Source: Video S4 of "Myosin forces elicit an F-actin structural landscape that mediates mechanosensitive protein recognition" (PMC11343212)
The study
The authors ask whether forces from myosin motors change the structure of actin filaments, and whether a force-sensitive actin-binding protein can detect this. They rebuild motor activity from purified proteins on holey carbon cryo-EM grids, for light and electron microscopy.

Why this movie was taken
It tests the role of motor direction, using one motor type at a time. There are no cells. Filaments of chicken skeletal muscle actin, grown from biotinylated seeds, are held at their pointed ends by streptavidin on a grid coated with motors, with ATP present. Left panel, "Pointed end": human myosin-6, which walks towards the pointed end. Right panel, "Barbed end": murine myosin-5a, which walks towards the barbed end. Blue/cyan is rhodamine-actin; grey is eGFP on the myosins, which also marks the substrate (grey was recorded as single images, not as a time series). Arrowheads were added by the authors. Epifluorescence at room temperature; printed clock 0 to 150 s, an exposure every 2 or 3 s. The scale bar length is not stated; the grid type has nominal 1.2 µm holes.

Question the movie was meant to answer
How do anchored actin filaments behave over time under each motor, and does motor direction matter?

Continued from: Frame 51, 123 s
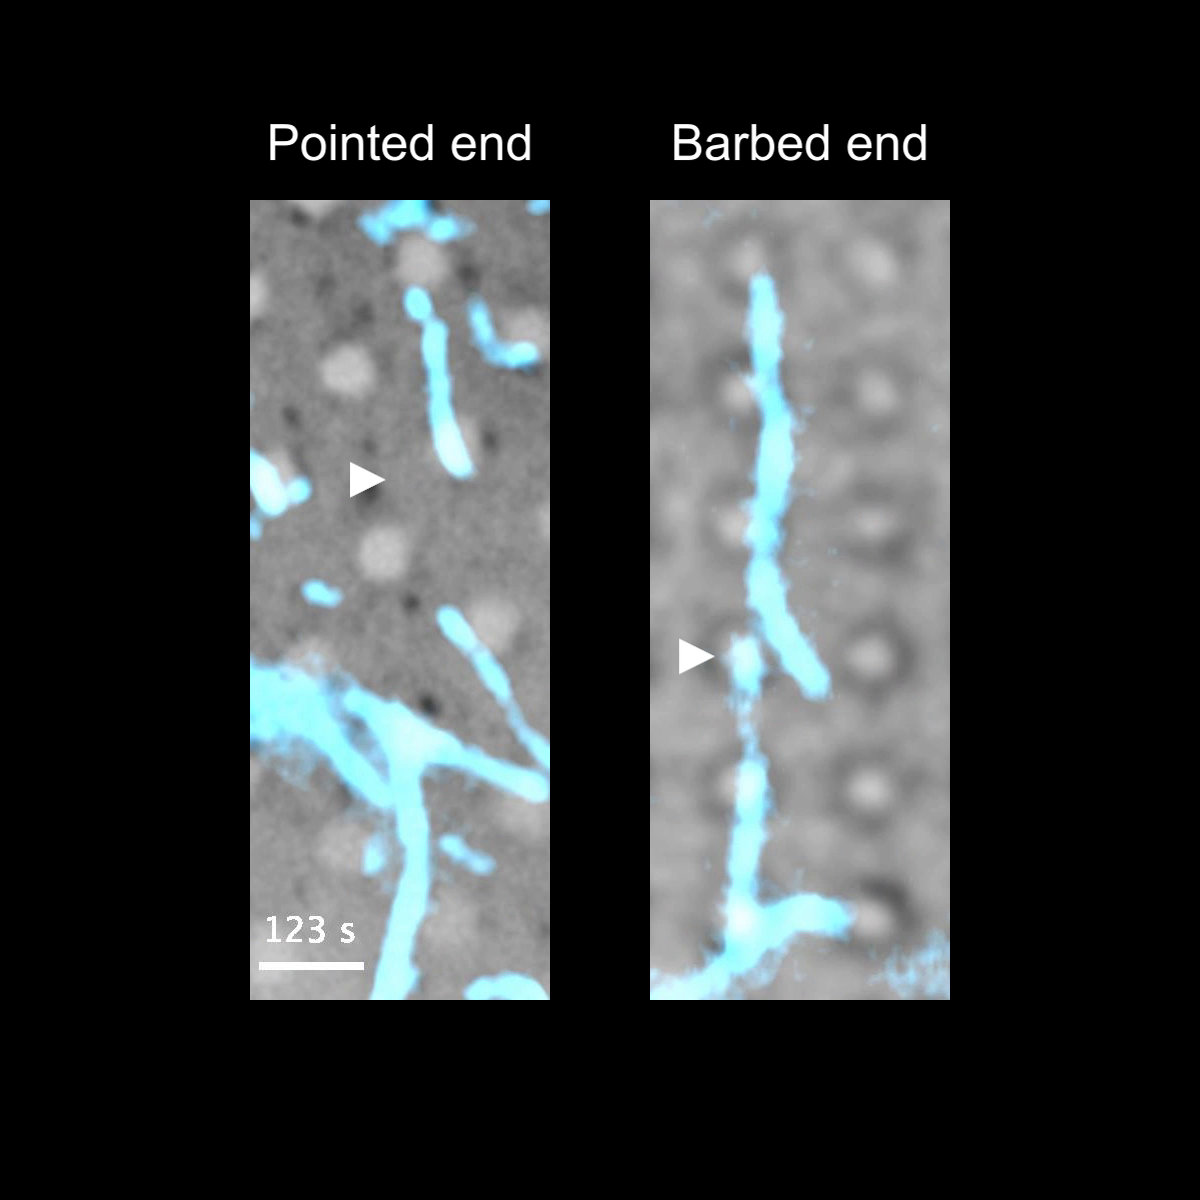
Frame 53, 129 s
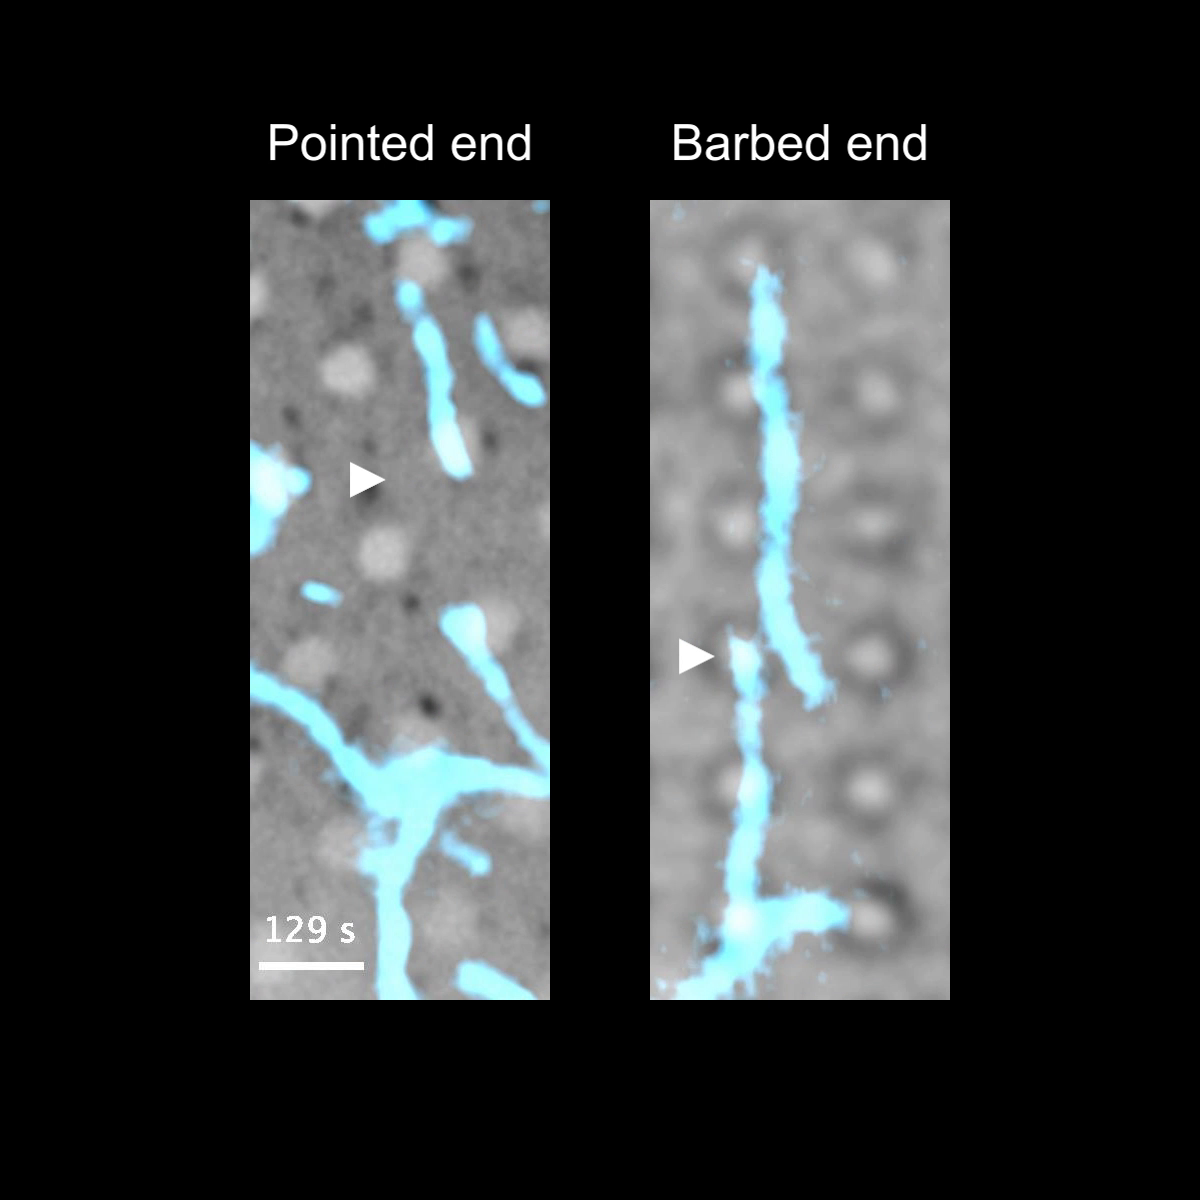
Myosin-6 is still working, and lateral contacts now bend the severed lower filament instead of leaving it straight. The crossing filament glides sideways, drawing in its trailing tip by 126 s and losing it by 129 s, while another filament stays pressed into the junction. By 129 s the shaft leans beneath that junction and kinks where it meets the short filament it had left by 123 s. Motors pulling contacting filaments in different directions probably cause this, though overlap hides the cut end and any further retreat. In the anchored upper fragment, the cut end holds while the neck near the other end thins and the small terminal piece shifts slightly outward. That favours partial breakage or separating strands near the tether over a simple bend, but they are not clearly parted.

Myosin-5a's broken strand keeps its free end and forms no new buckle. The thread below the arrowhead becomes thicker and continuous by 126 s and stays so, strengthening the case for an intact link and a single break at the former fold, although an added filament could also thicken it.

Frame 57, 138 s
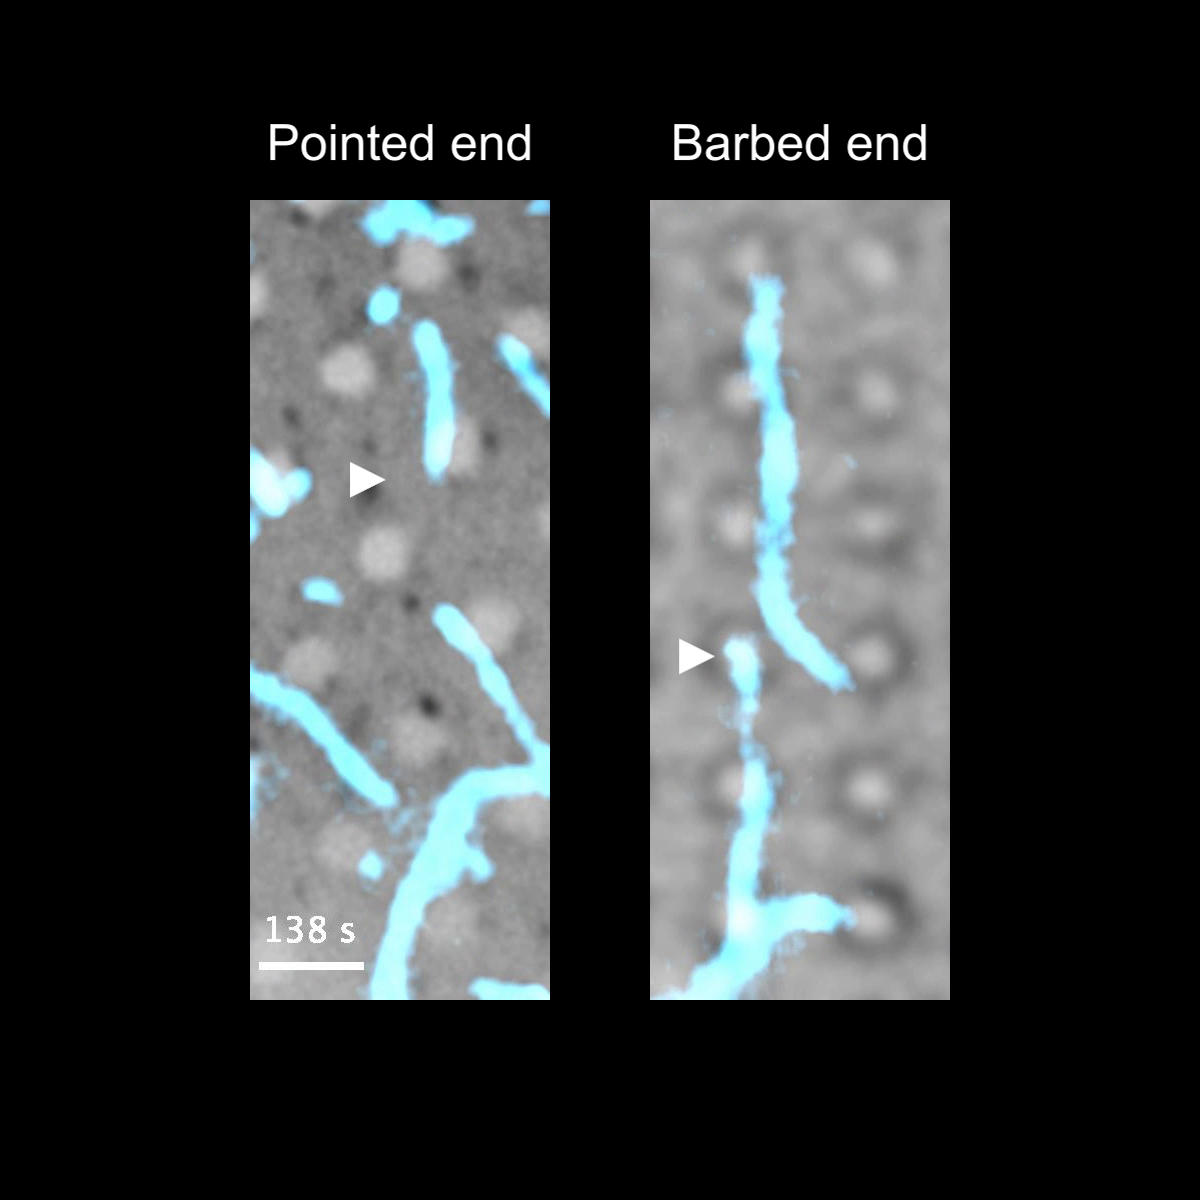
Myosin-6's anchored upper fragment now breaks near its tether. The thinned neck is an open gap by 132 s, and the small terminal piece drifts away by about half a micrometre. The longer part swings its cut end sideways but does not run off, so it is probably still held by motors or another attachment; tether tension alone no longer explains its position.

Lower down, the crowded junction comes apart. The filament pressed in from the side separates by 135 s, while the severed filament's shaft swings away and forms a smooth arc with the crossing filament. A side nub is left behind as a separate piece. Lateral contacts probably yielded to motors pulling in different directions, though overlap still hides the cut end.

Myosin-5a's broken strand curves its free end farther outward without buckling. The thread below the arrowhead thins again, so its earlier thickening was probably added actin and the link remains uncertain.

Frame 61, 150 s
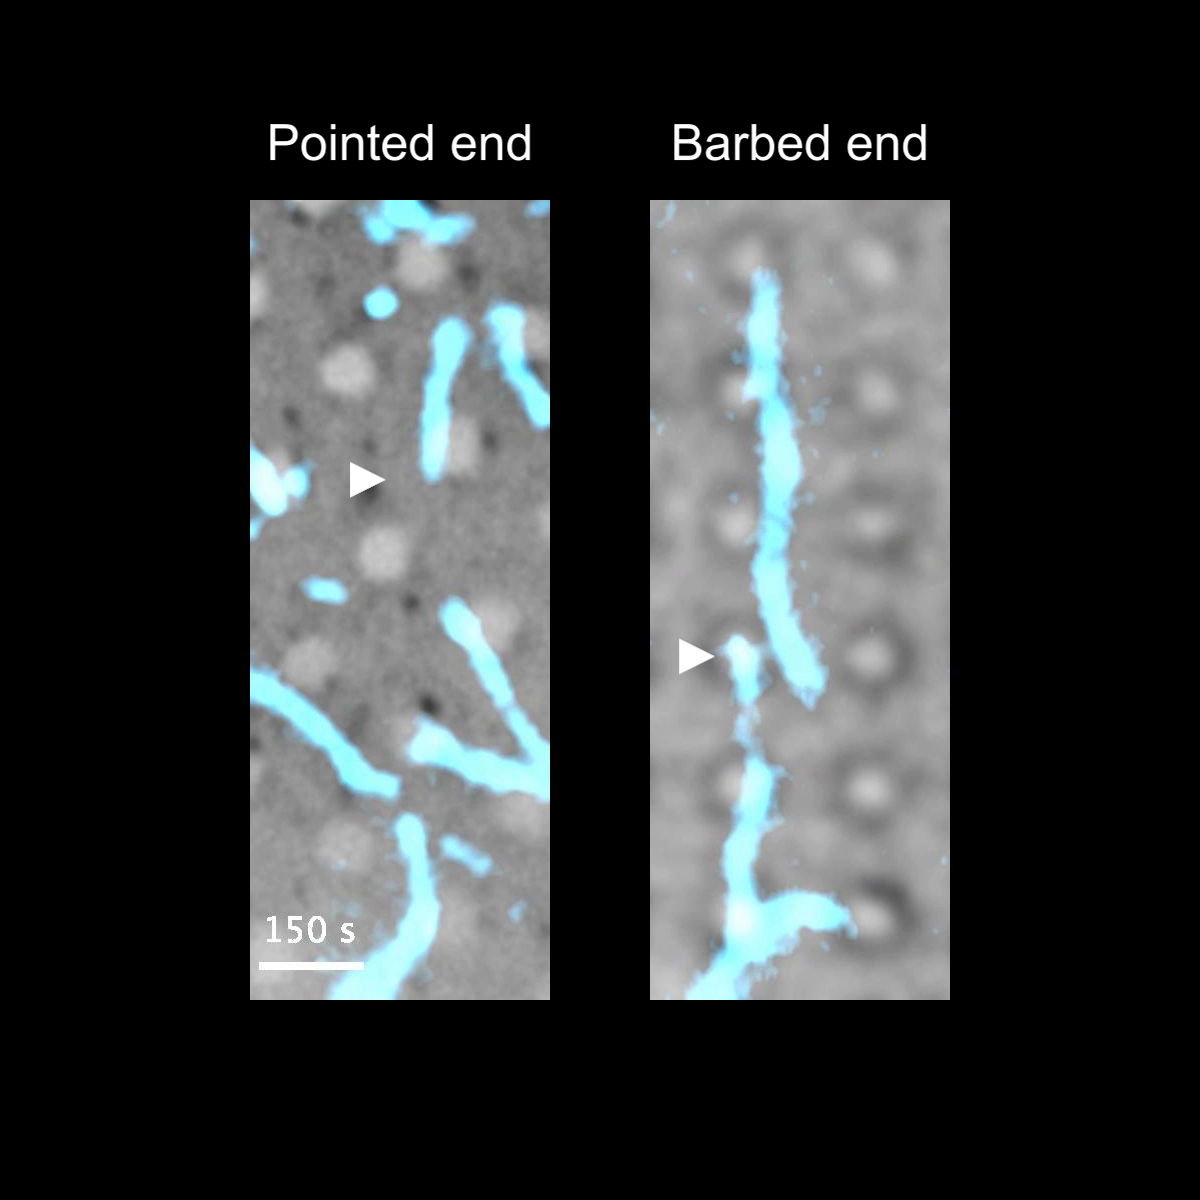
Myosin-6 keeps rearranging actin to the end. The arc formed by the severed filament and its crossing partner holds through 144 s, then parts near its bend by 147 s. One arm swings out straight and the other retreats, as expected when stored bending and opposing motor pulls are released, either by fracture or because overlapping ends let go. The side spur detaches by 150 s. In the upper fragment, the formerly tethered end swings about half a micrometre while the original cut end stays put, so the hold has moved to that lower end, supporting separation from the tether.

Myosin-5a's broken strand swings its free end inward at 147 s and partly back, without buckling; the lower link remains faint and uncertain.

Overall, myosin-6 kept its anchored filament straight until it broke, and myosin-5a buckled its filament before that broke too. This fits tension versus compression set by motor direction, although one filament each and possible light damage limit the conclusion.

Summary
Surface-fixed myosins use ATP to drive actin opposite to their walking direction, while a tethered pointed end resists. Myosin-6 should therefore pull the filament taut, and myosin-5a should push it into its anchor.

With myosin-6, the filament slid lengthwise by 9 s, probably taking up slack, then stayed nearly straight with its upper end held from about 18 s. A waist appeared at 48–57 s, filled, returned by 75 s, and parted by 84 s. The lower piece then retreated about 1.2 µm in 12 s, as expected of actin freed from its tether, and kept that average pace past neighbouring filaments to 117 s. The upper piece parted again near its apparent anchor by 132 s.

With myosin-5a, the filament, already bent at 0 s, deepened a buckle within 9 s. Between 42 and 45 s one bend straightened as the other enlarged, leaving a single hairpin from 51 s. That hairpin was lost by 96 s, probably by breakage near its tip, and no new buckle formed. The broken strand stayed in place. Both panels still showed moving actin late in the movie.

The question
The movie answers the question partly. Under myosin-6 the anchored filament stayed straight and broke, and its severed piece moved away from the anchor (24, 84–96 s). Under myosin-5a the filament buckled, folded and then apparently broke (9, 24, 51, 96 s). This contrast supports motor direction setting tension or compression, and shows that either load can precede breakage.

It is not conclusive. Each motor has one main filament; tethers, polarity and force are not visible. The motors also differ in speed: in the authors' unanchored movie actin glides roughly six times faster on myosin-5 (about 0.26 µm/s) than on myosin-6 (about 0.04 µm/s), and density and force may differ too. Bundling, lateral contacts and light damage could also contribute. The nearest control, the authors' ATP-free movie with both motors, shows filaments staying put, unbroken for at least 100 s until the signal grows noisy. That favours motor work over light alone as the cause of movement and breakage, but one filament there is strongly curved too, so only changes in shape count as evidence of force.

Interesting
1. About half a micrometre of slack passed from one buckle to the other within one exposure interval (42–45 s). Motors may act as temporary clamps that divide a filament into separately loaded segments. Moderately sure of the transfer, unsure of the cause. Test: faster imaging with single-molecule myosin tracking, at varied motor density.

2. Under myosin-6 the future break site thinned at 48–57 s, filled by 60 s, and thinned again before parting at 84 s; actin also thinned near the tether at 120–132 s. A bundle may fail strand by strand, a weak spot may lose and regain signal as filaments slide, or the segment may move out of focus. Moderately sure that the break came at the earlier waist, low confidence in the cause. Test: count filaments by correlative cryo-EM, calibrate rhodamine intensity, and vary light dose and oxygen scavenging.

3. The severed filament met a neighbour's tip at 105–108 s and then dropped away, yet its average pace did not change; a shared arc later parted (147 s). Motors bridging filaments, or residual biotin–streptavidin links, may transmit force sideways and bend filaments more than they slow them. Moderately sure that contacts deflect filaments, unsure what forms them. Test: dilute the actin, block free streptavidin, and image myosin as a time series.

